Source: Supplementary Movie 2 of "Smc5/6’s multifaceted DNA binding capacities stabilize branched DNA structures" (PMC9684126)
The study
The authors use purified budding yeast Smc5/6, a DNA replication and repair complex, and watch it on single DNA molecules with optical tweezers plus confocal fluorescence. There are no cells. One bacteriophage λ DNA (48.5 kbp) is held between two 4.89 µm polystyrene beads. At low force (~5 pN) it stays double-stranded; at high force (~60 pN) parts peel into single strands, starting from internal nicks or untethered DNA ends, so double-stranded, single-stranded and junction DNA coexist.

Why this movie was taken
To test whether ATP hydrolysis matters for binding. The complex carries Walker B mutations (Smc5-E1015Q, Smc6-E1048Q) that impair ATP hydrolysis but not ATP binding. Green: Alexa555-labelled mutant Smc5/6 (20 nM). Red: LD650-labelled RPA (10 nM), which binds single-stranded but not double-stranded DNA. ATP is 2 mM. Single panel of repeated 2D scans as the tether goes from low to high force; axes in µm, clock printed below, 0 to 51.58 s, 55 frames (about 1 s apart). DNA itself is not labelled.

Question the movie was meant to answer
Where, if anywhere, along the DNA do the mutant Smc5/6 and RPA signals appear, and do they change as the DNA is stretched?

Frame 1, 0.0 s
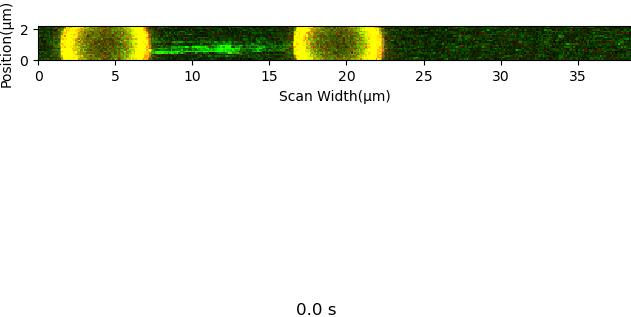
Purified mutant Smc5/6 is already on the DNA before any stretching. Its signal forms a streaky band between the beads, strongest from the left bead to about the middle of the tether, while no distinct RPA signal stands out there. RPA binds only exposed single strands, so the duplex appears largely intact and the mutant is probably on double-stranded DNA.

Smc5/6 is a ring-like SMC complex whose Smc5 and Smc6 heads sandwich ATP. In SMC complexes generally, ATP binding brings the heads together and hydrolysis lets them separate, resetting the complex. The Walker B mutations should leave ATP bound but poorly hydrolysed, so the association seen here suggests that efficient hydrolysis is not required for binding.

The bead surfaces are roughly 10 µm apart, well short of λ DNA's contour length of about 16.5 µm, so the tether is slack. Thermal motion of the slack DNA during the scan probably smears bound complexes into streaks, so individual positions, and whether complexes slide, cannot be judged yet. Signal on the beads cannot be read as DNA binding.

Pulling should next straighten the duplex, then peel strands apart, testing whether the mutant stays on duplex, collects at junctions, or joins RPA on single strands.

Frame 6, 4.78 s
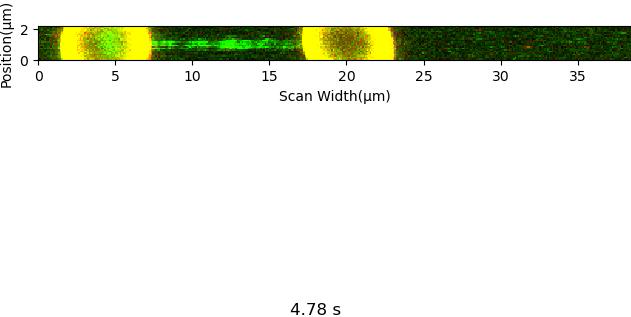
The tether has just begun to be pulled, and the mutant Smc5/6 stays on the DNA as it lengthens. The right bead holds still for about three seconds, then moves outward by roughly half a micrometre, starting at about 3.8 s. The DNA is still stretched to only about 65% of its contour length. At that extension, force on duplex DNA is normally well below 1 pN, so the bead is drawing out thermal coils rather than straining base pairs. That fits the absence of RPA along the tether: no single strand is evident yet.

The Smc5/6 band now looks more like separate patches, including one near mid-tether, and fainter signal reaches the right bead. Reduced DNA wandering probably makes the bound groups easier to resolve, though the patches are still too blurred to count complexes or tell whether they slide. The Smc5/6-channel glow that appears abruptly over the left bead may be protein stuck to it, and says nothing about DNA binding.

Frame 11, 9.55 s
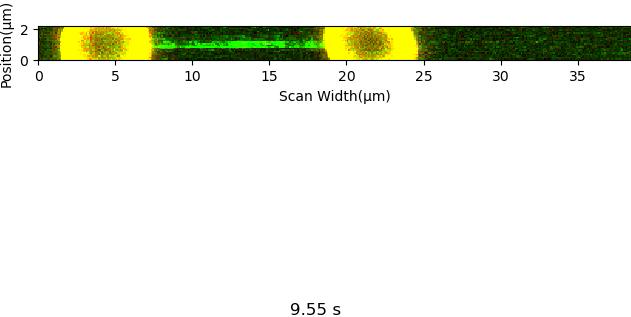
The mutant Smc5/6 stays bound as the duplex is drawn out, and its signal now reaches almost continuously from bead to bead. The right bead moves away steadily at about 0.3 µm/s, leaving the DNA at roughly 75% of its contour length. Duplex DNA at that extension should still carry well under 1 pN, so the pull is removing thermal bends, not melting base pairs. RPA still shows no distinct signal on the tether, as expected if no long single strands are exposed.

The signal beside the right bead is clearer than before. More Smc5/6 may have bound from solution, but straighter DNA also stays better in the scan plane, so this is not proof of loading. A Smc5/6-rich zone stays near the midpoint of the lengthening tether, and weaker zones keep their relative places on either side. The bound population therefore seems to be carried along with the DNA rather than spreading over it, although motion blur still hides individual complexes.

The glow over the left bead has dimmed but not gone, as expected if protein stuck there is bleaching.

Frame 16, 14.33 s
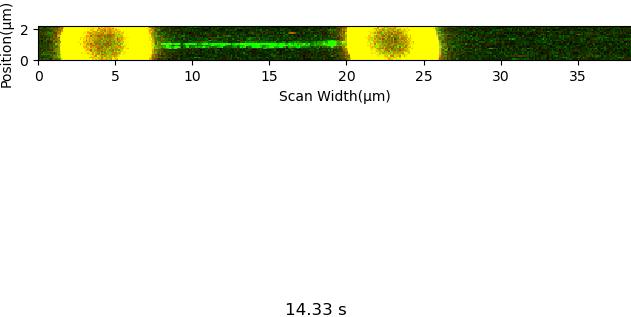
The mutant Smc5/6 stays bound while the DNA is drawn out by another 1.4 µm, at the same steady 0.3 µm/s. Its signal still runs nearly from bead to bead but has tightened from a broad, streaky band into a thin, broken line. Tension is probably suppressing the duplex's sideways thermal motion, so the narrowing mainly reflects straighter DNA; summed Smc5/6 signal varies too much from scan to scan to show loading or loss.

The tether is near 83% of its contour length, where duplex DNA still normally bears about 1 pN or less. Strand peeling is therefore not expected, and RPA remains undetected along the tether. One brief RPA-channel flash lies off the DNA line, so it is probably free protein or noise.

The uneven Smc5/6 pattern keeps its layout as the DNA lengthens, with patches and thin zones moving outward in proportion. This argues against extensive sliding at this time scale. A patch beside the right bead is brightest in the latest scan, but that end has carried Smc5/6 throughout, so this is not evidence of new clustering.

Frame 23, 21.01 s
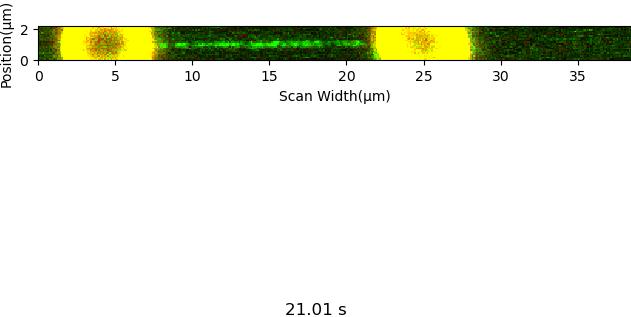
The mutant Smc5/6 stays on a duplex that is now nearly straight, so taking out the thermal bends has not stripped it off. The right bead keeps moving away at just under 0.3 µm/s, adding about 1.9 µm. From the bead centres, the DNA now spans roughly 15.6 µm, near 94% of its contour length. Ordinary double-stranded DNA at that extension normally carries several piconewtons, about the study's low-force condition and far below the ~60 pN needed for peeling. RPA accordingly still forms no distinct signal on the tether.

Smc5/6 now appears as patches with gaps, strong around mid-tether and sparse in the zone before the right bead, where a patch near the DNA end still recurs. Allowing for the lengthening, patches and gaps keep their places on the DNA from scan to scan. The complexes therefore mostly ride with the duplex, and any sliding is probably short-range.

Wild-type Smc5/6 also favours the centre of λ DNA, which is about 70% A/T and prone to local melting (PMC9756111). The mid-tether enrichment may reflect the same preference, so it need not depend on hydrolysis.

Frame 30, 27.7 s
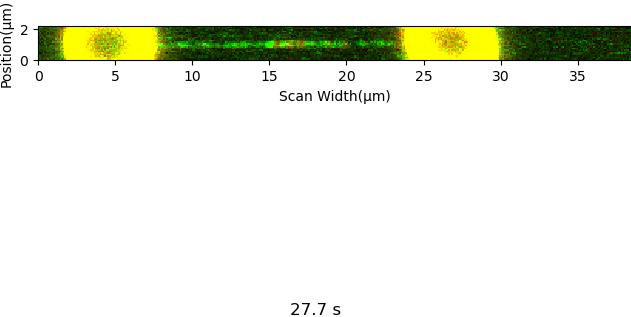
The DNA seems to have reached the point where its strands begin to separate, and RPA now marks the first likely single-stranded stretch. RPA signal just clears the noise mid-tether at 25.8–26.8 s, then becomes a distinct patch about 2 µm long at 27.7 s, with two fainter foci in the right arm. The patch spans about 47–60% of the tether, so it starts inside the DNA rather than at a bead. An internal nick is one likely cause. The centre of λ DNA is also A/T-rich and prone to local melting (PMC9756111), so force-induced melting there is another.

The right bead keeps retreating at about 0.28 µm/s, leaving roughly 17.3 µm between the attachment surfaces, about 105% of contour length. Duplex DNA normally bears tens of piconewtons there, close to the peeling force. The left bead has also shifted slightly inward, as if tension is pulling it against its trap.

The mutant Smc5/6 remains along both arms. The strong Smc5/6 patches that now border or overlap the RPA were already on this DNA as duplex, so their presence here does not show new recruitment to junctions.

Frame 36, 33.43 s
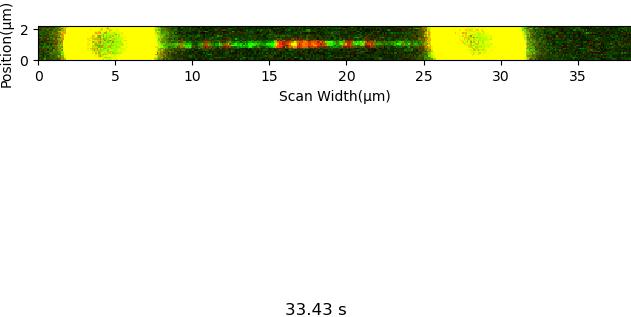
The duplex is now overstretching, and RPA coats single strands as they open. The RPA patch of 27.7 s persists in every scan, brightens and grows from about 2.3 to 3.6 µm. Its left border stays put while the right one advances, so the duplex on the left is barely consumed and opening runs mainly rightward. A Smc5/6 spot inside the patch also moves away from that left border, from about 0.8 to 1.3 µm, so strands are opening on both sides of it. Some growth is simply lengthening, because single strands near 60 pN extend roughly 1.7-fold further than duplex. The right bead has retreated another 1.8 µm at about 0.3 µm/s, taking the tether to around 115% of contour length.

Separation is not confined to one site. Two RPA foci in the right arm grow steadily, and others open in the left arm from about 31 s, probably at further nicks or weak stretches. Between the right-arm sites, Smc5/6-marked duplex survives as islands under 1 µm long.

The inner Smc5/6 spot is one that sat on the duplex before RPA arrived. Bleed-through is unlikely to explain it, because equally strong RPA beside it carries little Smc5/6. The mutant has therefore stayed in place while DNA around it opened, whether on leftover duplex, a junction or a single strand.

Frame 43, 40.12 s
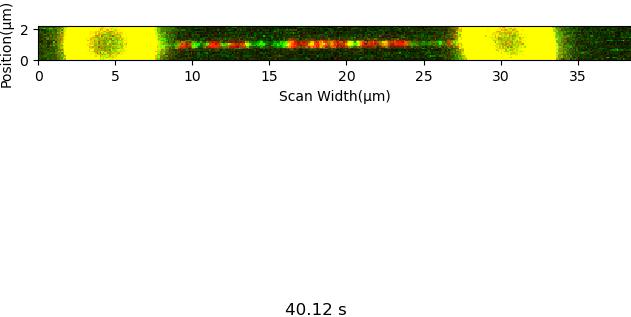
The duplex is now peeling at several sites at once, and RPA coats each new single strand. The small RPA spots in both arms have grown into micrometre-scale tracts. Those on the right have joined the original patch, forming an almost continuous stretch about 8 µm long. The right bead retreats another 1.9 µm at an unchanged 0.3 µm/s, leaving the tether near 127% of contour length. In overstretched DNA, that would typically mean about a third of the base pairs are lost.

Mutant Smc5/6 still marks the DNA between the left tracts and the main patch. This segment shortens from about 2.7 to 2.3 µm while shifting rightward, so it is probably duplex that is carried along as the left arm opens and is slowly eroded at its ends.

The right arm shows how mixed spots arise. The Smc5/6-marked duplex islands there narrow until RPA closes in on both sides, leaving compact Smc5/6–RPA spots at the same places on the DNA. The mutant is thus held through the opening, probably on the last duplex or the two junctions that bound it, though binding to the peeled strands is possible. Strong RPA nearby with almost no Smc5/6 rules against bleed-through. An RPA spot beside the right bead is clear only in the latest scan, so end-peeling there is unproven.

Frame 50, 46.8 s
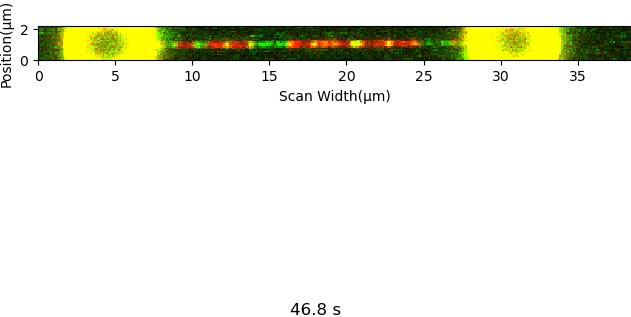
The stretched DNA is now being held rather than pulled, and its pattern of duplex and single strands largely settles. The right bead moves about 0.3 µm more until roughly 41 s, then stops, leaving the tether near 129% of contour length. With the pull over, large-scale peeling stops too. The RPA tracts gain at most a few tenths of a micrometre at some borders, trimming the middle duplex to about 2.1 µm. They also brighten by roughly 15–20% and look more continuous, so RPA is probably still filling exposed strands and keeping them from reannealing.

Holding the DNA still makes Smc5/6 behaviour easier to judge. The mutant remains on the duplex between the left and main RPA tracts. Three strong mixed Smc5/6–RPA spots inside the main tract recur at fixed positions for several seconds, and another lies between the left tracts. That argues for stable binding at junctions or residual duplex over rapid sliding, though exchange at fixed sites is possible.

The RPA spot beside the right bead also recurs, so a small opening there is now more credible, but bead glare still limits this.

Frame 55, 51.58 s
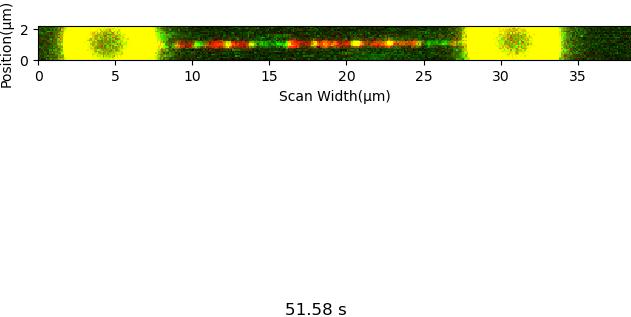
The held DNA has essentially reached a steady state: the bead stays put, and the RPA tracts keep their borders without further peeling or visible reannealing. Mutant Smc5/6 stays too. Three strong mixed Smc5/6–RPA spots within the main tract recur in every scan at unchanged positions, strengthening the case for stable binding or exchange at fixed sites.

Smc5/6 also marks the borders. The middle duplex carries a similarly strong Smc5/6 spot at each end, both within about 0.3 µm of an RPA border, and a weaker one sits at the right edge of the main tract. This fits junction binding at both ends of the duplex, although duplex-bound complexes close to the border would look the same at this resolution. Spots inside the tract could still be residual duplex or peeled strands. In other work, wild-type Smc5/6 is enriched at such junctions and hardly moves on single strands (PMC9756111).

Smc5/6 in the interior of the middle duplex is fainter than at its ends. Its slightly larger scan-to-scan variation is no more than weaker signal might give, so it does not show movement.

Overall, efficient ATP hydrolysis seems unnecessary for Smc5/6 to bind duplex or persist at these mixed sites. Without wild type here, subtler effects on affinity or mobility remain untested.

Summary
Smc5/6 is a ring-like ATPase. Its Walker B mutations should leave ATP bound but poorly hydrolysed, and the same double mutant shows no detectable hydrolysis in other work (PMC10132971), so the movie tests binding without turnover. Mutant Smc5/6 is already on slack duplex DNA at 0 s. From about 3.8 to 41 s the tether is drawn out at roughly 0.3 µm/s. Until about 25 s the pull mainly removes thermal bends; Smc5/6 tightens into a thin, patchy line whose patches ride with the lengthening DNA, with no distinct RPA. RPA then reports strand opening: faint signal mid-tether at 25.8–26.8 s becomes a clear patch at 27.7 s, near 105% of contour length. The patch grows, right-arm foci from 27.7 s and left-arm foci from about 31 s become long tracts, and Smc5/6-marked duplex islands between them shrink into mixed Smc5/6–RPA spots by about 40 s. Once pulling stops near 129% of contour length, the pattern largely settles, and Smc5/6 remains on the middle duplex, at its ends and at the mixed spots to 51.58 s.

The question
The movie answers partly. It shows clearly that the mutant binds along the DNA before stretching and keeps its place on it (0–25 s), when RPA forms no distinct signal, so duplex binding does not seem to need efficient ATP hydrolysis. As force rises, RPA appears in the interior (27.7 s) and spreads into tracts (33.43–40.12 s). Smc5/6 stays on RPA-poor segments, at tract borders, and at fixed mixed spots inside tracts (40.12–51.58 s). The strongest of those spots descend from Smc5/6 already on the duplex, so they show retention more clearly than new recruitment. They fit junction binding, but residual duplex or peeled strands are not excluded. The paper's companion wild-type movie, without RPA, also shows Smc5/6 on slack duplex and a few compact spots at the end of the pull, but its dye differs, so affinity and mobility cannot be compared. Force is not displayed. Loop extrusion is not tested either, since wild type stalls near 0.5 pN (PMC10132971).

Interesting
First, Smc5/6 patches on the duplex persist as compact mixed spots after the DNA around them opens. I am confident of the continuity, less so of what holds them: residual duplex, paired junctions or single strand. Moving the tether to protein-free buffer, with bleaching controls and kymographs, would separate retention from exchange. Lowering the force would test function, because wild-type Smc5/6 at tract ends protects RPA tracts from reannealing (PMC9756111).

Second, the duplex segment between RPA tracts survives overstretching but erodes from about 2.9 to 2.0 µm, with Smc5/6 at both ends. It may be GC-rich, lack nicks, or be stabilised by Smc5/6; its survival is fairly certain, the cause is not. Test it with orientation-marked λ DNA, defined nicks, and force–extension curves with and without Smc5/6.

Third, the first RPA patch opens at about 47–60% of the tether, where Smc5/6 was already abundant. The A/T-rich centre of λ DNA could both attract Smc5/6 and melt first, or a nick could lie there by chance. One tether cannot decide; mapping first openings on many ligase-repaired tethers, with and without Smc5/6, would.

